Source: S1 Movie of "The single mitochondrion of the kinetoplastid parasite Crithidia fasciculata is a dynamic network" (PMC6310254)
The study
The authors express GFP targeted to the mitochondrial matrix (mitoGFP) in C. fasciculata, a mosquito parasite with one mitochondrion per cell, and use fixed and live imaging to study the shape of this organelle through the cell cycle and in the swimming (nectomonad) and adherent (haptomonad) forms.

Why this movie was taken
It is part of the basic live description of swimming cells. One untreated nectomonad from an asynchronous culture, with a single flagellum (G1 phase), is immobilised in agarose at 27°C. Top panel: mitoGFP (green, mitochondrial matrix), maximum projection of spinning-disk confocal z-stacks. Bottom panel: greyscale transmitted-light view of the same cell (the exact optics are not stated). The mitochondrial DNA (kDNA) is not stained; the paper says its position is usually visible as a dark area surrounded by a small loop of GFP signal, used as a landmark to check for cell rolling or shifting. Z-stacks 2 min apart; printed clock (h:min:s) from 00:00:00 to 01:02:00. Scale bar 5 µm.

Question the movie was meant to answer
Does the shape or connectivity of the mitochondrion change over time in a non-dividing cell, and if so, how and where?

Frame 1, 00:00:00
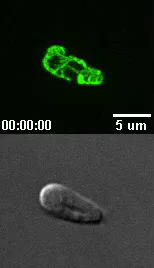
This swimming-form *Crithidia* cell packs its entire mitochondrial compartment into one organelle, and matrix-targeted GFP fills its lumen, so the signal traces where matrix extends. In kinetoplastids generally, the mitochondrion branches beneath the microtubule-supported cell surface, and its DNA, the kDNA disk, is tethered through the mitochondrial membranes to the flagellar basal body. That anchor should hold one region in place while other branches may be free to move, fuse or divide. In many eukaryotes, balanced fission and fusion remodel such networks; the movie asks whether this happens here without the demands of division.

At the start, the mitochondrion is an extended network running nearly the whole length of the roughly 8–9 µm cell. Tubules enclose large matrix-free spaces in the broader half, while the narrower end holds a tighter mesh with a thick, bright matrix-rich patch at its inner edge. One branch along the cell's side appears to end freely, just short of that patch. The gap could be a real break or a link too thin to detect, and crossings in the projection may not be true junctions. Several small loops could surround the kDNA, so I cannot yet assign it, or the flagellar end, confidently.

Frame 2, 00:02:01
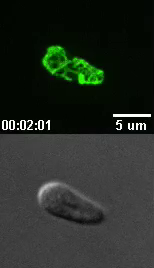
The mitochondrion is remodelling its midsection within two minutes, in a cell that is not dividing. Matrix previously ran in a continuous strand along one side from the broad half to the narrow half. That strand is now faint or interrupted where it leaves the broad half, whose tubules form a more closed ring. Just beyond, the long matrix-free window has been replaced by a mesh of smaller loops, as expected if branches slid sideways and perhaps fused. Thin strands still bridge the two halves, so one branch may have divided or narrowed, but the organelle has not split.

The cell's outline, the thick matrix patch and the free-ending branch barely move, which argues against whole-cell rolling, although small tilts could still alter overlaps in the projection. A rounder loop with a dim centre now stands out in the narrow end, a plausible but unproven kDNA site. Whether the gap is true fission depends on whether it persists.

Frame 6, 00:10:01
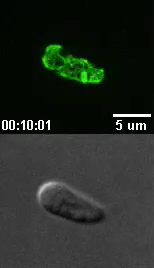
The mitochondrion appears to be making new links in its midsection while opening up at the broad end. The branch that ended freely beside the matrix-rich patch extends by 4 min and meets the base of the patch by 6 min, enclosing a large matrix-free window. The link is still there at 10 min, so probable tip-to-side fusion is a better reading than a passing overlap, although matrix exchange was not tested. Finer strands then subdivide the window, perhaps by branching or lateral sliding.

On the opposite side, a short projection appears by 6 min and is absorbed into a small loop by 8 min. The gap noted earlier along that edge persists and widens, leaving the broad end's cap as a hook with a free tip, consistent with fission and retraction. The two halves remain joined.

The patch and narrow end hardly move, making remodelling more likely than rolling. The patch may lie near an anchored region, but the kDNA remains unassigned.

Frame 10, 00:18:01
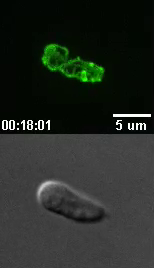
The mitochondrion closes the open hook at its broad end into a loop again, so the earlier break was reversible. At 12 min the hook still ends freely, and a straight strand joins the broad end to the midsection, beside a newly rounded matrix-free window. Faint strands reach into the gap at 14 min. By 16 min a thin tubule curves from the cap back to the neck between the two halves, and it is still there at 18 min. Tip growth followed by fusion is likely, although a strand sliding in from another depth could look similar.

The new tubule does not restore the original side strand. The halves now meet at a narrow neck, yet the cell outline shows no furrow, so this shape belongs to the organelle, not to cell division. A small bud on the midsection's edge persists from 14 min, perhaps a new branch starting.

The matrix-rich patch stays put and shows a slightly dim centre at 16 min. Its roughly 1 µm length would suit an anchored kDNA site, but this remains a guess.

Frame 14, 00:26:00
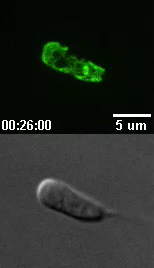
The mitochondrion's broad-end loop opens again, but the cell is probably starting to roll, so the cause is less certain than before. The linking tubule persists to 22 min, and by 24 min the cap is a free-tipped hook, still free at 26 min. Renewed fission and retraction would explain this, as would a link carried onto another face of the cell. Fine strands cross the midsection at 24 min and become a fainter mesh by 26 min, while the other side keeps the two halves joined.

The flagellum comes into view at the narrow end from 22 min, making this the anterior and the broad cap the posterior. It is far too long to have grown in minutes, so it probably swung into focus. Over the same minutes the matrix-rich patch, steady for the first 20 min, moves about a quarter of the cell's width toward the midline. A roll about the long axis explains both better than drift of one region. The patch lies across the cell's axis near the flagellar end and had a dim centre at 20 min, strengthening it as the kDNA site, though without a DNA stain this stays provisional.

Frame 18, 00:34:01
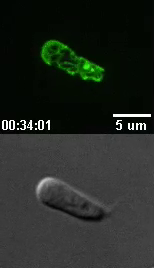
The mitochondrion shows its posterior cap rejoined on one side and then opening on the other, while the cell keeps rolling. By 28 min the hooked cap again meets the midsection along its original side, enclosing a matrix-free space about 2 µm across, perhaps occupied by the nucleus. The halves meet at a narrow neck, without a furrow in the cell, and the link remains through 34 min.

The bright patch has now crossed the midline toward the rejoined side, while a smaller bright spot anterior to it moves away from that side. Features on opposite faces of a rolling body should move in opposite directions like this. The returning link may be new fusion, or a strand from another face brought to the edge.

Fine strands cross the matrix-free space, modestly at 30 min and more densely by 32 min. By 34 min they outline smaller loops, while the opposite side strand is interrupted near the cap. This could be fission, a thinned tubule, or a strand rolled away from the edge; other connections keep the organelle joined. The patch changes from a crosswise bar to a rounded, filled body, perhaps because it is seen from a new angle, so losing its dim centre does not count strongly against it as the kDNA site.

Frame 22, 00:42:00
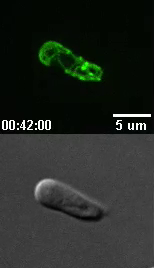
The mitochondrion clears its midsection and shows a rerouted link to its posterior cap, as the slow roll nears its end. The fine strands that crossed the midsection at 34 min are mostly gone by 36 min, leaving one matrix-free space about 2 µm across. They may have retracted, merged with the bordering tubules, or turned out of overlap.

The side gap seen at 34 min persists and widens, so the cap becomes a free-tipped hook by 40–42 min. The bright patch now barely moves, but the anterior spot crosses from just over a third to about 0.6 of the cell's width, and a shallow concavity is growing on the flank with the gap. The gap may thus be fission and retraction, or an existing opening turned into profile. The broken strand's midsection end reaches the cap's inner cross-strand, and by 42 min this link is very thin, while the opposite side still clearly joins cap and midsection.

Near the flagellar end, matrix frames a small dark centre from 40 min, clearest at 42 min. The roll may have exposed it. It is a plausible kDNA candidate just anterior to the patch, but the flagellar pocket, which also lies at this end, or an ordinary mesh window would look the same.

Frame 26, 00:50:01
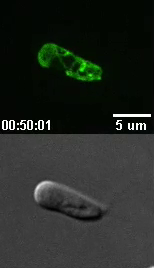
The mitochondrion now settles: its midsection changes far less between frames than in the first half hour, and its overall layout holds. Remodelling continues locally. In the posterior cap, the matrix-free window seen at 42 min fades gradually and is gone by 50 min, leaving a nearly continuous, dimmer sheet. A fenestration probably closed as bordering tubules widened or merged, though strands overlapping at different depths could look similar. The patch and anterior spot are nearly steady, so roll now contributes little.

Where the cap joins the side strand, a small loop appears by 44 min, lengthens by 46 min and persists through 50 min. A side branch may have fused back onto the network, or the strand may have split along its length.

The cap's free tip has not reconnected, so this opening has outlasted the earlier one. The very thin link to the opposite side of the midsection also survives, showing that thinning need not lead promptly to fission.

The anterior dark centre stays clear through 48 min, then becomes indistinct by 50 min. The kDNA should not disappear, so either a small tilt hid it or this was another kind of gap in the matrix; its assignment remains provisional.

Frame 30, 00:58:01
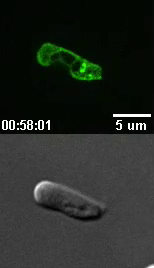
The mitochondrion draws its midsection network toward one side of the cell, merging some tubules and keeping others as very thin links. The small loop beside the posterior cap is still open at 52 min but closes by 54 min, and a thicker, continuous side strand remains through 58 min. The loop's two arms probably zipped together or fused, though overlap at different depths could look the same. A dim window also shows in the cap at 52 min and is faint again by 54 min, so the sheet is not fixed.

On the opposite side, a thin thread spans the cap's gap at 52 min but is gone by 54 min, so a brief reconnection is possible but unproven. The midsection's blunt corner there then retracts into a rounded edge, and its thin link shifts inward. By 56–58 min fine strands tie this link to the cap's inner edge, suggesting a new route rather than repair of the old side strand.

The cell has a shallow concavity on this same flank, about 0.3 µm deep, but the matrix withdraws much farther, so the outline alone cannot explain it and there is no furrow. The bright patch and anterior spot are nearly steady, so local remodelling explains these changes better than rolling. The kDNA site remains unresolved.

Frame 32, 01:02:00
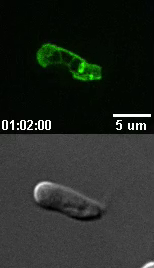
The mitochondrion ends the hour still reworking its thinnest parts. By 60 min a fine strand crosses the long midsection space, and by 62 min it separates two windows, with a third, rounder one beside the bright patch. It probably formed by branching or by sideways sliding of the strands seen at the cap's inner edge at 58 min. The posterior cap looks more speckled, but no lasting window opens in it, so I do not read this as the sheet breaking up.

On the side that broke earlier, the midsection's rounded corner thins to a faint thread, leaving a thicker blunt-ended branch anteriorly. This may precede fission, but the movie ends first.

The opposite side strand stays thick and joins both halves, and the cell shows no furrow. Connectivity therefore appears to change repeatedly without division, mostly in the midsection, while the posterior cap changes less from frame to frame and the anterior keeps its general layout. Projection, and the roll in the middle of the movie, leave individual junctions and the kDNA site uncertain.

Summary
This *Crithidia* cell houses its mitochondrial matrix in one branched organelle extending nearly the length of the cell. At 0 min, tubules enclose wide matrix-free spaces, with a tighter mesh at the flagellar end. The side strand beside the posterior cap weakens by 2 min, the cap is a free-tipped hook by 8–12 min, and a new tubule closes it at 16 min. A free branch on the other side reaches the bright patch by 6 min. From about 22 to 44 min the cell most likely rolls about its long axis: the bright patch crosses from one side of the midline to the other, a spot anterior to it crosses the opposite way, the flagellum swings into view, and the shallow concavity shifts to the other flank. The cap's reopening at 24 min, rejoining at 28 min and opposite opening at 34 min fall within this roll. After 44 min the view is nearly steady. The cap's window has filled into a sheet by 50 min, a side loop closes by 54 min, and fine strands re-form in the midsection.

Some matrix always appears to join the two halves. Fission and fusion could explain the changes, alongside tubule sliding, thinning and retraction. In the related *T. brucei*, a dynamin-like protein divides the mitochondrion (PMC5421789); nothing in this movie reports that protein. No division furrow forms.

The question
Partly answered. Mitochondrial shape clearly changes in this single-flagellum cell without visible division, mainly in the midsection, where early frame-to-frame change is about three times that in the cap or the anterior. Connectivity probably changes too: the tip joining the patch at 4–6 min, the hook forming and the loop closing at 16 min are the best evidence, because landmarks show no roll then. Loop closure at 52–54 min is the best late case. The openings and reconnections at 24–42 min are weaker, since a roll of at least an eighth of a turn could bring strands to the edge or take them away; the two side gaps might even be one gap seen from two sides. True fission and fusion are not proven, because projection, dim strands and two-minute sampling leave junctions ambiguous. No complete separation is seen. One cell cannot establish how common this is, or its rate.

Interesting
1. Remodelling slows. Midsection change per two-minute step falls to less than half after about 44 min, although earlier rates include some roll. The study's other swimming cell (S2) also settles after its first 20 min or so. The fall is fairly clear; the cause is not. Repeated light exposure or settling in agarose could contribute, since mitoGFP signal drops by about a third, or the organelle may alternate between active and quiet periods. Varying light dose and imaging interval would test this.

2. Very thin links survive for many minutes, including from 42 to 50 min, while nearby strands disappear. Thinning may be a stable state that preserves continuity, rather than a commitment to fission. Confidence is moderate for persistence, low for mechanism. Photoactivated matrix GFP would test whether matrix passes through; brief, conditional loss of the dynamin-like protein would test its role in breakage, with care because its loss in *T. brucei* also disturbs endocytosis (PMC5421789).

3. A matrix-rich patch persists 2–3 µm behind the anterior end, and the S2 cell keeps a similar one. Its change from block to rounded body to narrow bar here is partly a change of viewing angle. It could be a thicker lumen, overlapping tubules or a region near the kDNA, which sits by the flagellar base in trypanosomatids (PMC6029474). Its persistence is clear, its identity is not. DNA and basal-body markers plus correlative electron tomography would distinguish these.

